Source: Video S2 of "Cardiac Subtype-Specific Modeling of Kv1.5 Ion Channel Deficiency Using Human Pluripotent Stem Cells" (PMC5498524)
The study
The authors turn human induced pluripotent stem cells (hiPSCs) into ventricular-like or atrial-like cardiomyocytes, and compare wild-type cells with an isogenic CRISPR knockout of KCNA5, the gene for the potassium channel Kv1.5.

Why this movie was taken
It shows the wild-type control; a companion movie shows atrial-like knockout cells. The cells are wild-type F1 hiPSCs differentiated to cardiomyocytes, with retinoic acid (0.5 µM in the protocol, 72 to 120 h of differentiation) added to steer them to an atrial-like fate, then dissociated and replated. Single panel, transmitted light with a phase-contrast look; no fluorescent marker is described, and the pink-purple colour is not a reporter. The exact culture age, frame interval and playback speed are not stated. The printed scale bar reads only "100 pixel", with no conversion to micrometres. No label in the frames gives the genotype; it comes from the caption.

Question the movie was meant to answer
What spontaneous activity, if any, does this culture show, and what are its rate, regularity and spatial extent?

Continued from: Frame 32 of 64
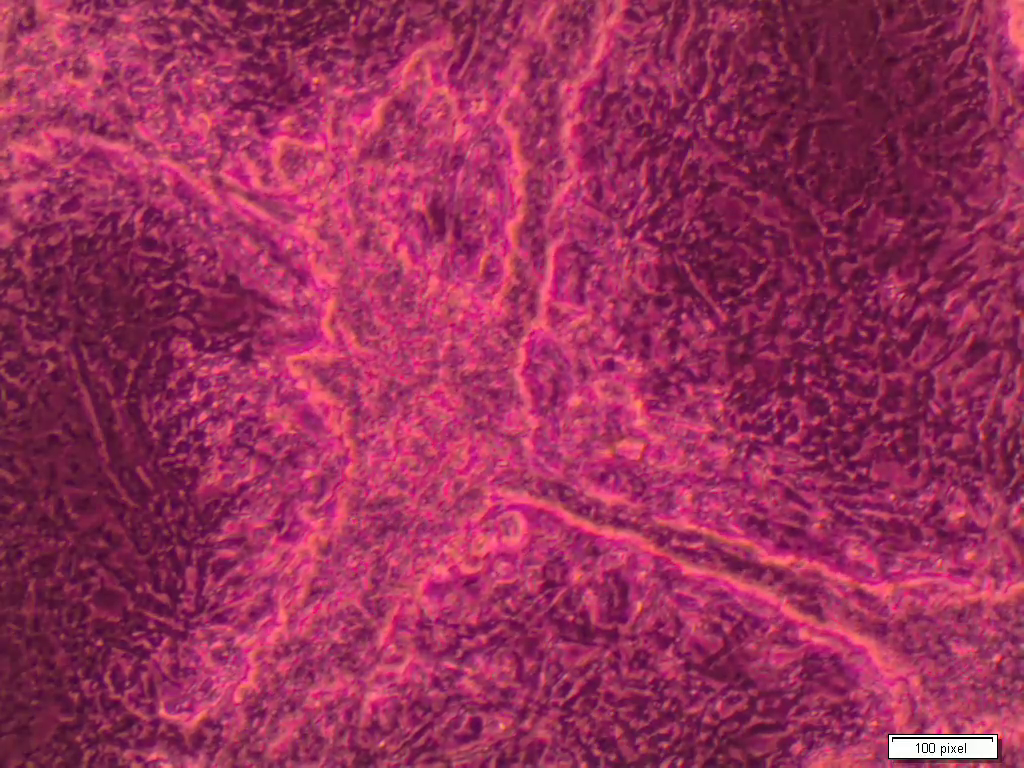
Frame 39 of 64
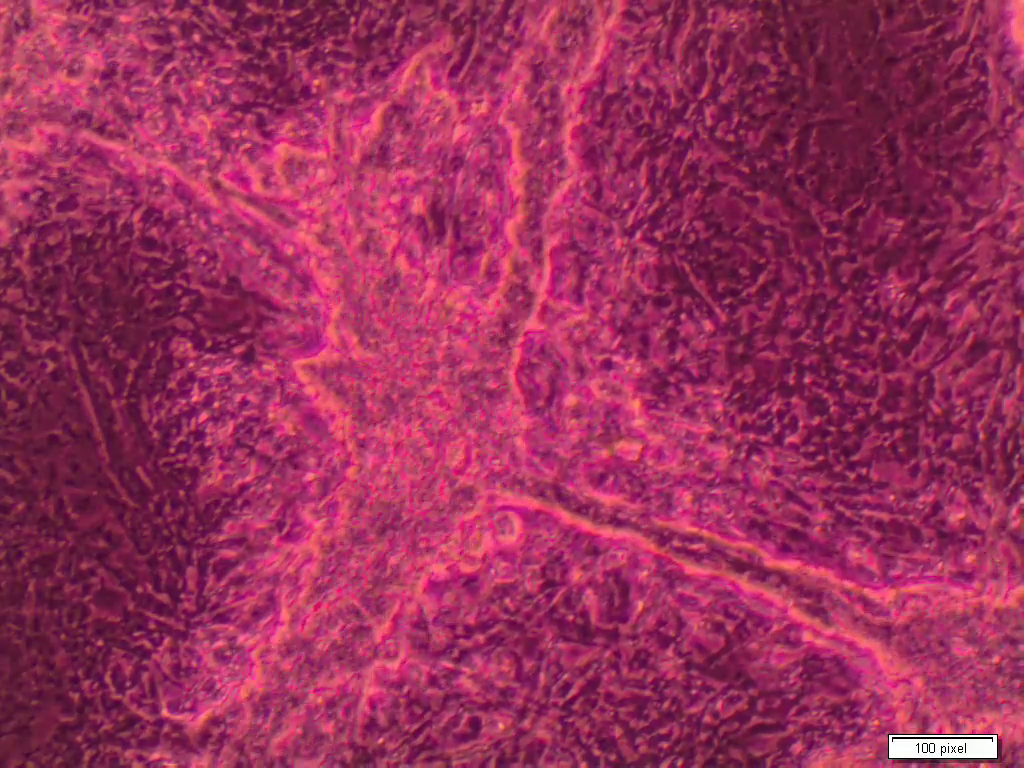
The tissue has fired its fourth twitch on schedule. It rested through frame 38, then within one step reached nearly full shortening: the notched left edge and the waist below the upper cord's base drew together, the rounded profile beside the lower-right cord followed, and the upper lobe came down toward the centre. The lower-right cord and the tissue at the end of the left cord slid outward as before. The waist travels farther than the notch, which probably reflects uneven anchorage or load. The flanking sheets remain nearly still, so shortening is confined to the thick tissue but shared by all its visible territories.

Onsets near frames 6, 17, 27 and 39 give intervals of about 11, 10 and 12 frames, as expected when a beat of roughly 11 frames is sampled in whole frames. The forecast held, which strengthens the case for a regular rhythm under one dominant pacemaking region, with no extra or dropped beat seen. Funny current and calcium cycling are probably bringing those cells to threshold after similar diastolic delays. Smaller beat-to-beat variation would be hidden by the sampling, and the rate in beats per minute remains unknown.

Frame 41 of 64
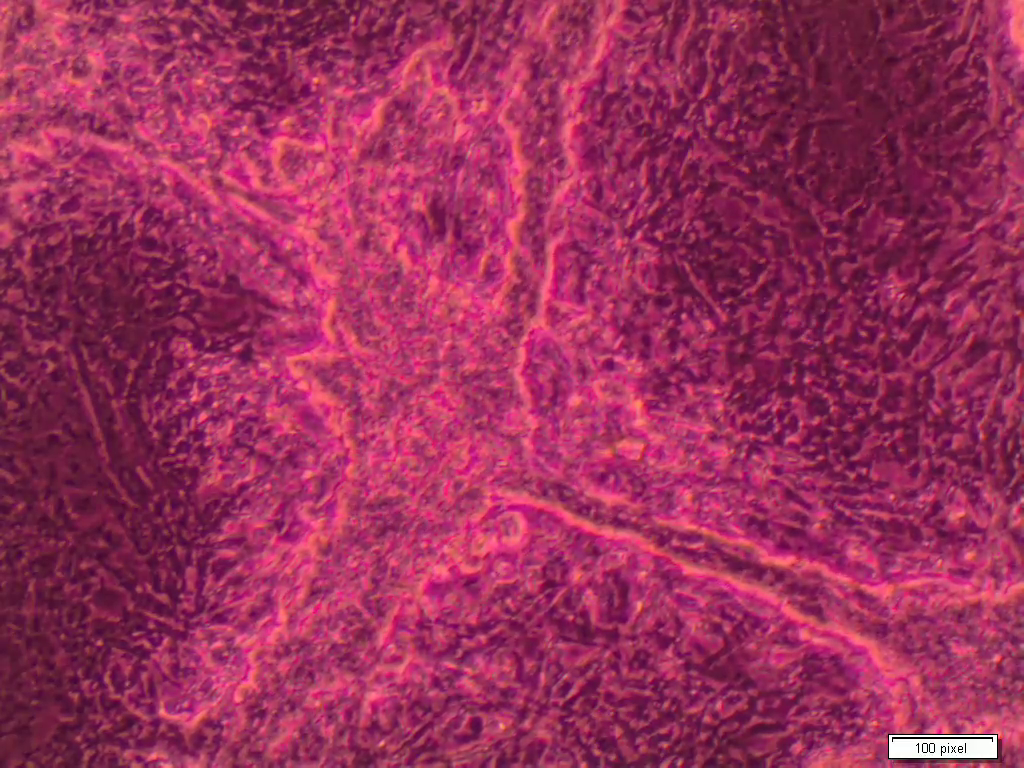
The tissue has relaxed from its fourth twitch, following the same course as before. At frame 40 the waist and the lower arm were already easing while the upper lobe edged slightly further in. Then, within one step, nearly everything recoiled: the waist and the rounded profile are home, and only the left margin, the upper lobe and the lower-right cord keep a small remainder. The lower-left halo sharpens again, and the flanking sheets barely move.

The thick tissue is clearly shortened for a little over two frames in each cycle of about 11, or roughly a fifth of the time, so it probably spends most of its time in diastole. That proportion needs no playback speed. A long rest would give SERCA and sodium-calcium exchange time to restore calcium balance, consistent with four similar twitches. It does not measure action potential duration or IKur.

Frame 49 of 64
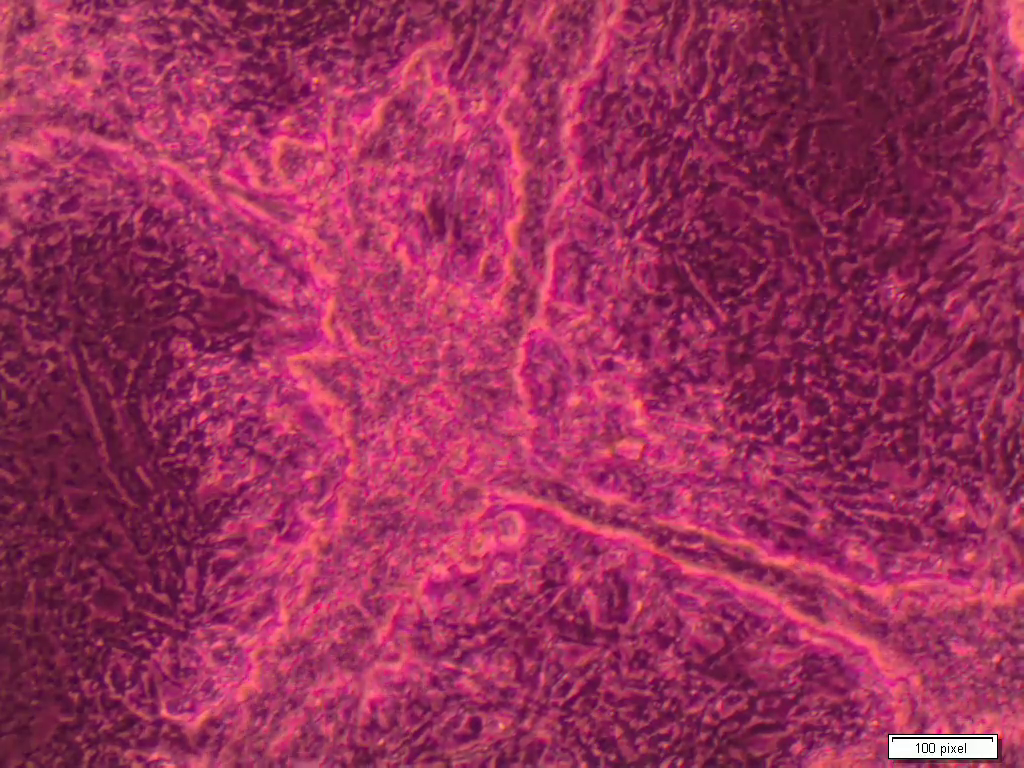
The tissue is starting its fifth twitch after another full rest. It settled by about frame 43 and stayed still through frame 48. Then the lower arm moved first, its edges drawing together, while the waist below the upper cord's base and the rounded profile beside the lower-right cord shifted by about half as much and the outer tissue at the cord ends by less. The upper lobe has not moved and the notched edge barely has. This nearly reproduces the pattern at frame 6, so it is an early phase of shortening and not a weak beat.

Onsets at frames 6, 17, 27, 39 and 49 give intervals of about 11, 10, 12 and 10 frames, a steady rhythm within sampling error. The tissue probably repeats a similar diastolic drift to threshold each cycle, with calcium now beginning to engage crossbridges in the lower arm. That the arm leads again, in every upstroke caught partway, argues for a consistent activation path or a fixed mechanical asymmetry, and against chance. The flanking sheets remain nearly still.

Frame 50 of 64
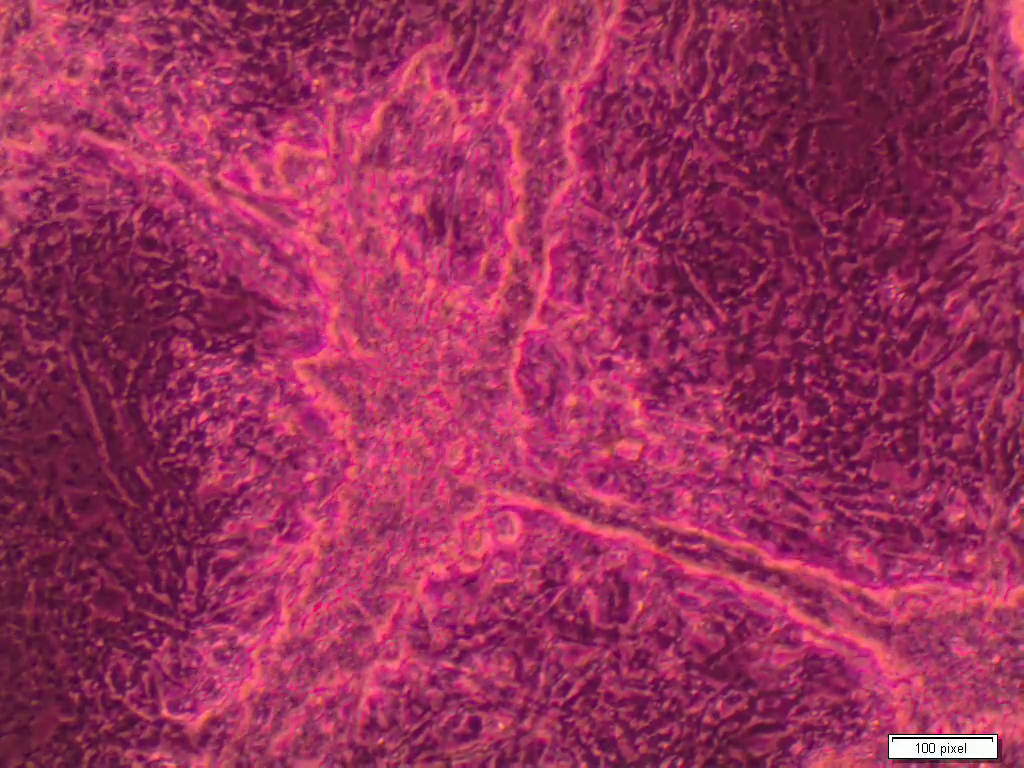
The fifth twitch is now near its peak. The notched left margin, which barely moved at frame 49, pulls inward while the waist and the base of the upper cord travel further toward it, narrowing the mass by about 7 percent. The upper lobe covers nearly its whole excursion within this one step, the lower arm completes the second half of its own, and the lower-right cord and the tissue at the end of the left cord slide outward. The flanking sheets stay nearly still.

The camera has caught this upstroke in two parts. Calcium bound to troponin is probably recruiting crossbridges across the coupled tissue, with the upper lobe engaged last. The sequence from lower arm to waist to upper lobe has now been seen in the first and fifth beats, so it is reproducible. Greater compliance of the lower arm could still explain its lead as well as earlier excitation, so it does not locate the pacemaker, which may also lie outside the field.

Five onsets, from frame 6 to frame 49, average about 10.8 frames apart. Alternation around 11 is what a steady rhythm would give when sampled in whole frames.

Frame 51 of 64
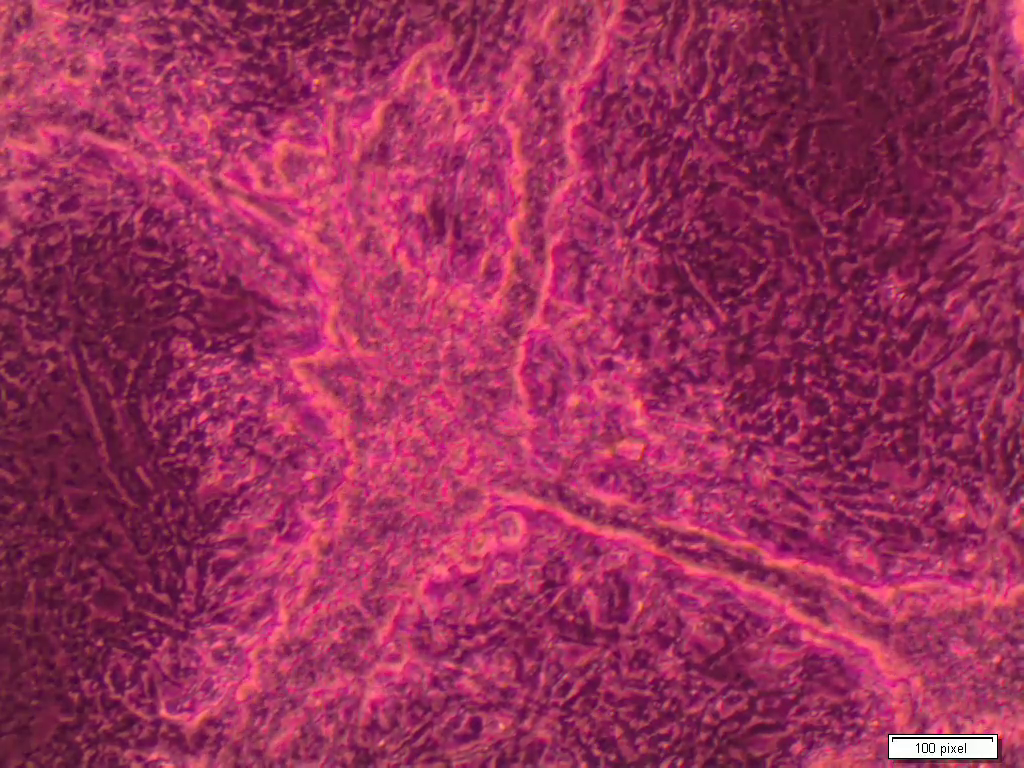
The tissue is relaxing from its fifth twitch, unevenly as before. The waist below the upper cord's base has made most of its return and the rounded profile beside the lower-right cord nearly all of it, while the left margin, the upper lobe and the lower-right cord still hold two thirds or more of their displacement. Only about half of the narrowing seen at frame 50 is undone. The middle of the upper cord is still being drawn along. The flanking sheets stay nearly still.

This beat began at frame 49, peaked near frame 50 and is mid-recoil at frame 51, the same course as the first, so its duration is similar. Calcium is probably leaving troponin again, letting stretched matrix and neighbours widen the mass, with the late-contracting upper lobe also late to release. At the established spacing, the sixth twitch should begin near frame 60.

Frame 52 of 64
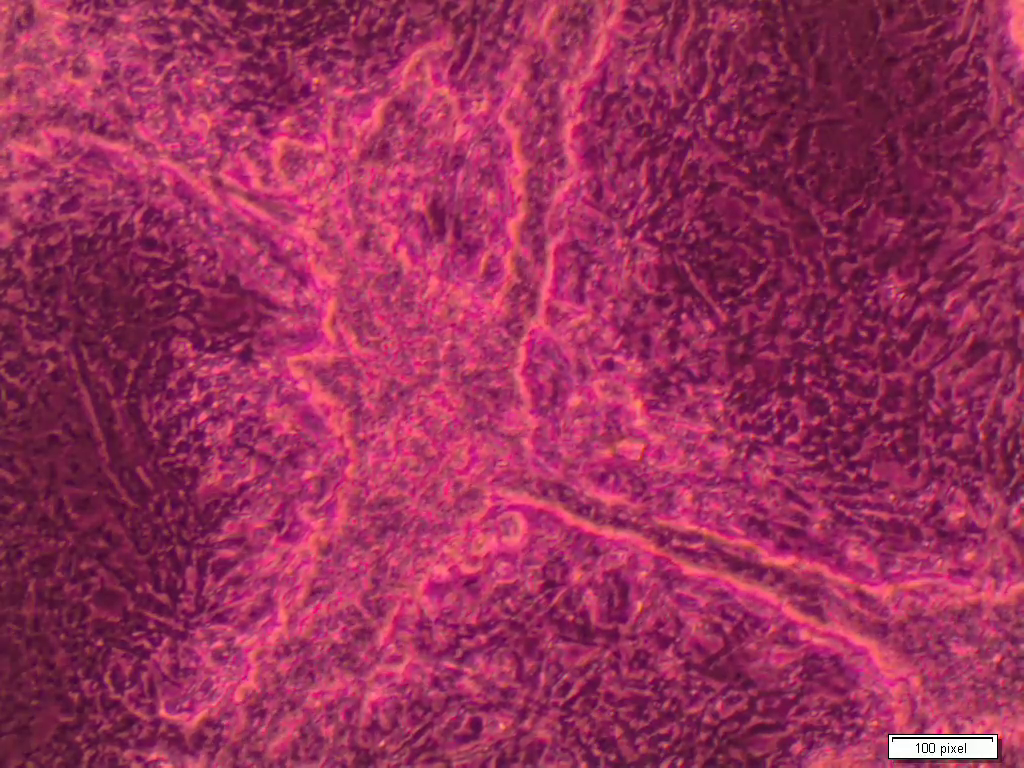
The upper lobe, the left margin above the notch and the lower-right cord now make their main recoil from the fifth twitch, while the waist, which relaxed early, adds only its last part. The notch tip itself moves only slightly, as it does throughout. About a sixth of the peak displacement remains across the thick tissue. The halos along both edges become more continuous, consistent with the tissue returning toward its resting thickness. The flanking sheets hold still.

This repeats the course of the first twitch at the same phase: waist first, upper lobe and outer tissue about one frame later. The lag is therefore probably a fixed feature of the tissue. Later activation, slower crossbridge detachment and viscoelastic drag remain possible causes, and this motion cannot separate them. The cardiomyocytes are probably re-entering diastole, with no sign of an early extra beat.

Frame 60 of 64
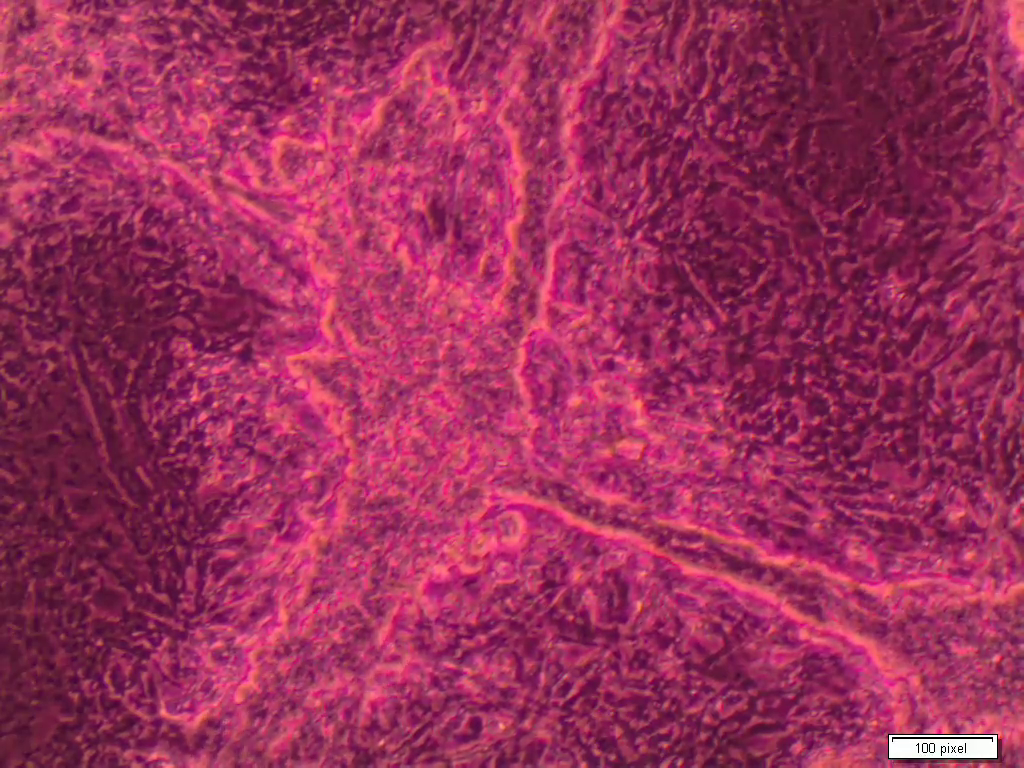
The sixth twitch is just beginning, on schedule. After its last settling around frames 53 to 55 the tissue held still through frame 59. At frame 60 the lower arm makes a small but clear inward shift, the rounded profile beside the lower-right cord and the waist follow faintly, and the upper lobe, the notch and the upper cord have not moved. The thick tissue at the far end of the lower-right cord has also started slightly. The flanking sheets are still, so this is shortening and not image noise.

The forecast near frame 60 has been met, and eleven frames have passed since the fifth onset. The camera has caught this beat even earlier in its rise than those at frames 6 and 49, and again the lower arm is the first part to move. Its cells have probably just been excited and calcium is beginning to engage crossbridges, while tension elsewhere is still too small to shift the tissue. That makes the lower arm's lead robust, although where the impulse starts, inside or outside the field, remains unknown.

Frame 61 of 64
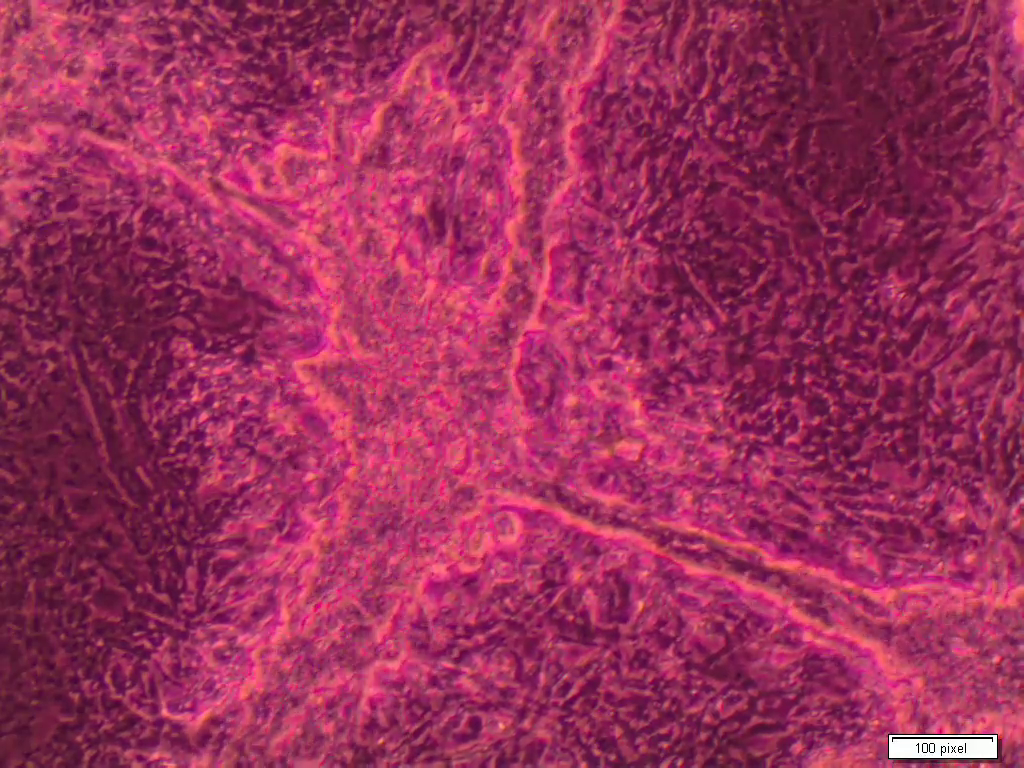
The sixth twitch is now at full shortening. The notched left margin and the waist below the upper cord's base draw together, the upper lobe comes down toward the centre, and the lower arm completes the movement it began at frame 60. The rounded profile beside the lower-right cord shifts inward, and the lower-right cord and the tissue at the end of the left cord slide outward. The flanking sheets stay nearly still, so the same thick tissue has responded to every beat.

First visible movements at frames 6, 17, 27, 39, 49 and 60 give intervals of 11, 10, 12, 10 and 11 frames, an average of 10.8. Estimating the time between frames at which each beat reaches a fixed fraction of its excursion brings the intervals to between about 10.2 and 11.1, so the scatter is mostly sampling. A small variation in diastolic drift remains possible. The rhythm is steady, probably under one dominant pacemaking region.

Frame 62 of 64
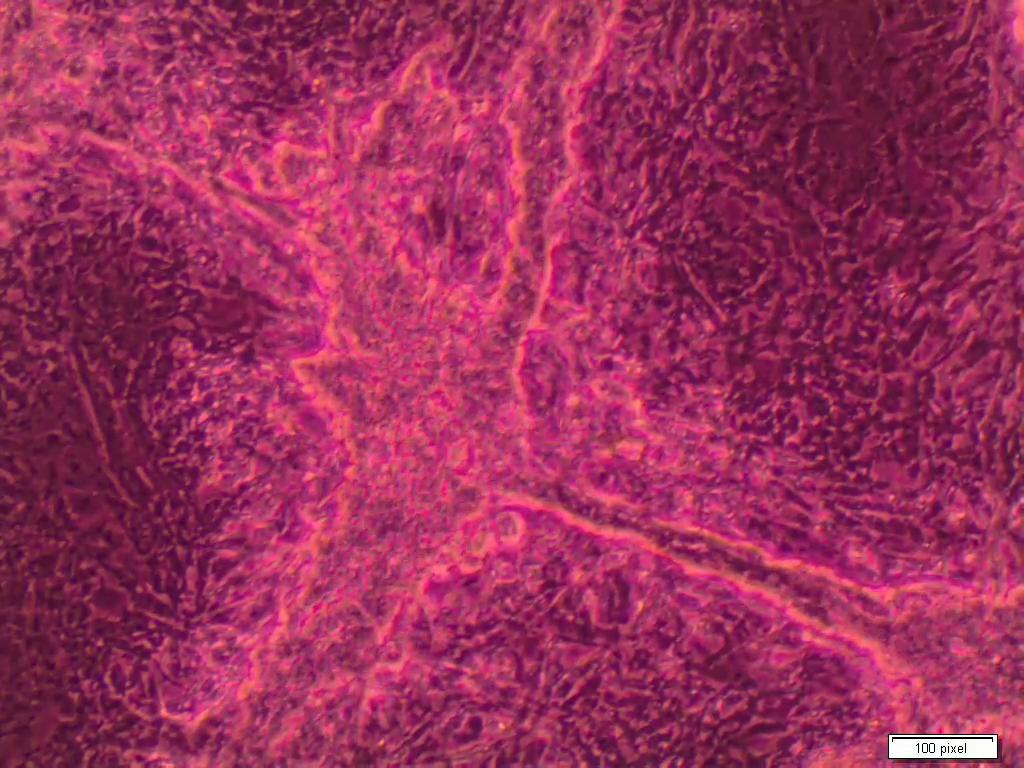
The tissue has begun to relax from its sixth twitch, and the camera has caught the recoil early. The waist below the upper cord's base and the rounded profile beside the lower-right cord have returned more than halfway, but the left margin, the upper lobe and the lower-right cord still hold four fifths or more of their displacement, and the middle of the upper cord is still being drawn along. About three quarters of the overall shortening therefore remains. The flanking sheets stay nearly still.

The waist leads the recoil and the upper lobe trails it, as in earlier beats. The number of clearly shortened frames varies from beat to beat because a brief twitch is sampled at different phases; the duration itself stays a little over two frames, without any sign of a change in action potential duration. SERCA and sodium-calcium exchange are probably clearing calcium as crossbridges detach, soonest in the waist or against the lightest load there.

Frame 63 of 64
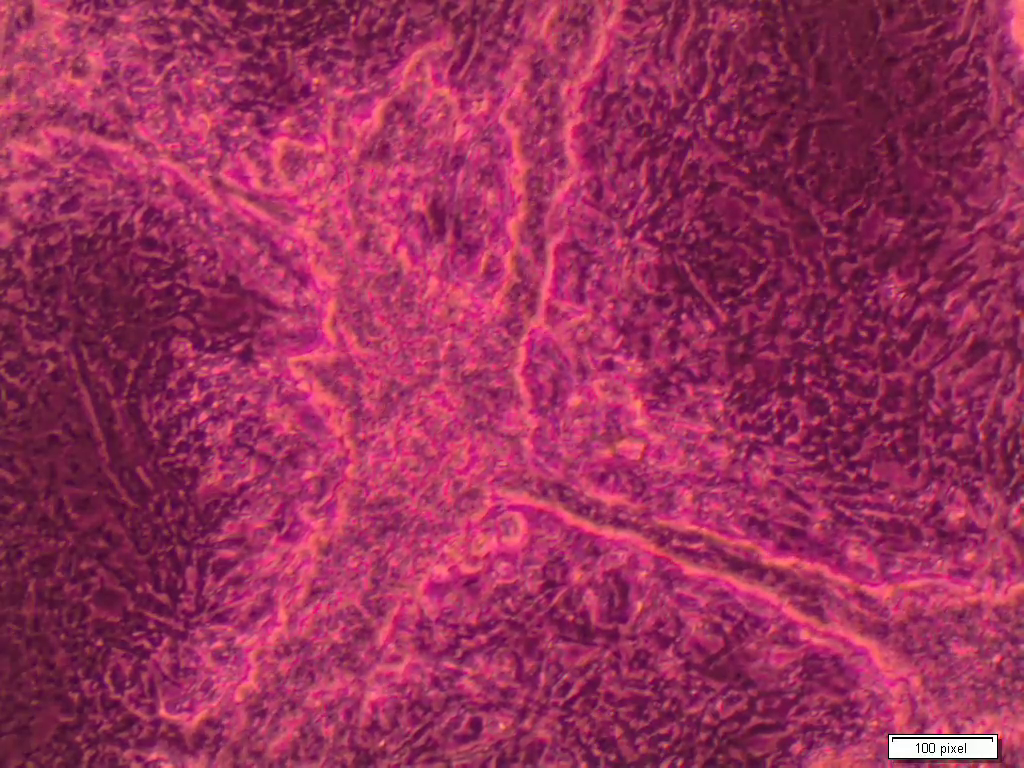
The main recoil of the late-relaxing regions happens in this step. The upper lobe, the left margin above the notch and the lower-right cord return most of the way, and the waist, already more than halfway back, almost reaches rest. About a quarter of the overall displacement remains, chiefly in the upper lobe, left margin and outer cord. Halos and texture sharpen as the tissue settles, though compression may contribute. The flanking sheets hold still.

Early release of the waist and later release of the upper lobe have now been seen in all six beats, so this order is probably a stable property of the tissue, set by activation timing, local calcium clearance or load.

The wild-type culture therefore beats spontaneously and regularly, about every 10.8 frames. The shortening spreads through the central mass and the thick tissue at the cord ends, while the thin sheets stay still. Cells in the sheets could be excited without shortening visibly, so electrical spread may be wider. The rate in beats per minute and Kv1.5's contribution remain unmeasured here.

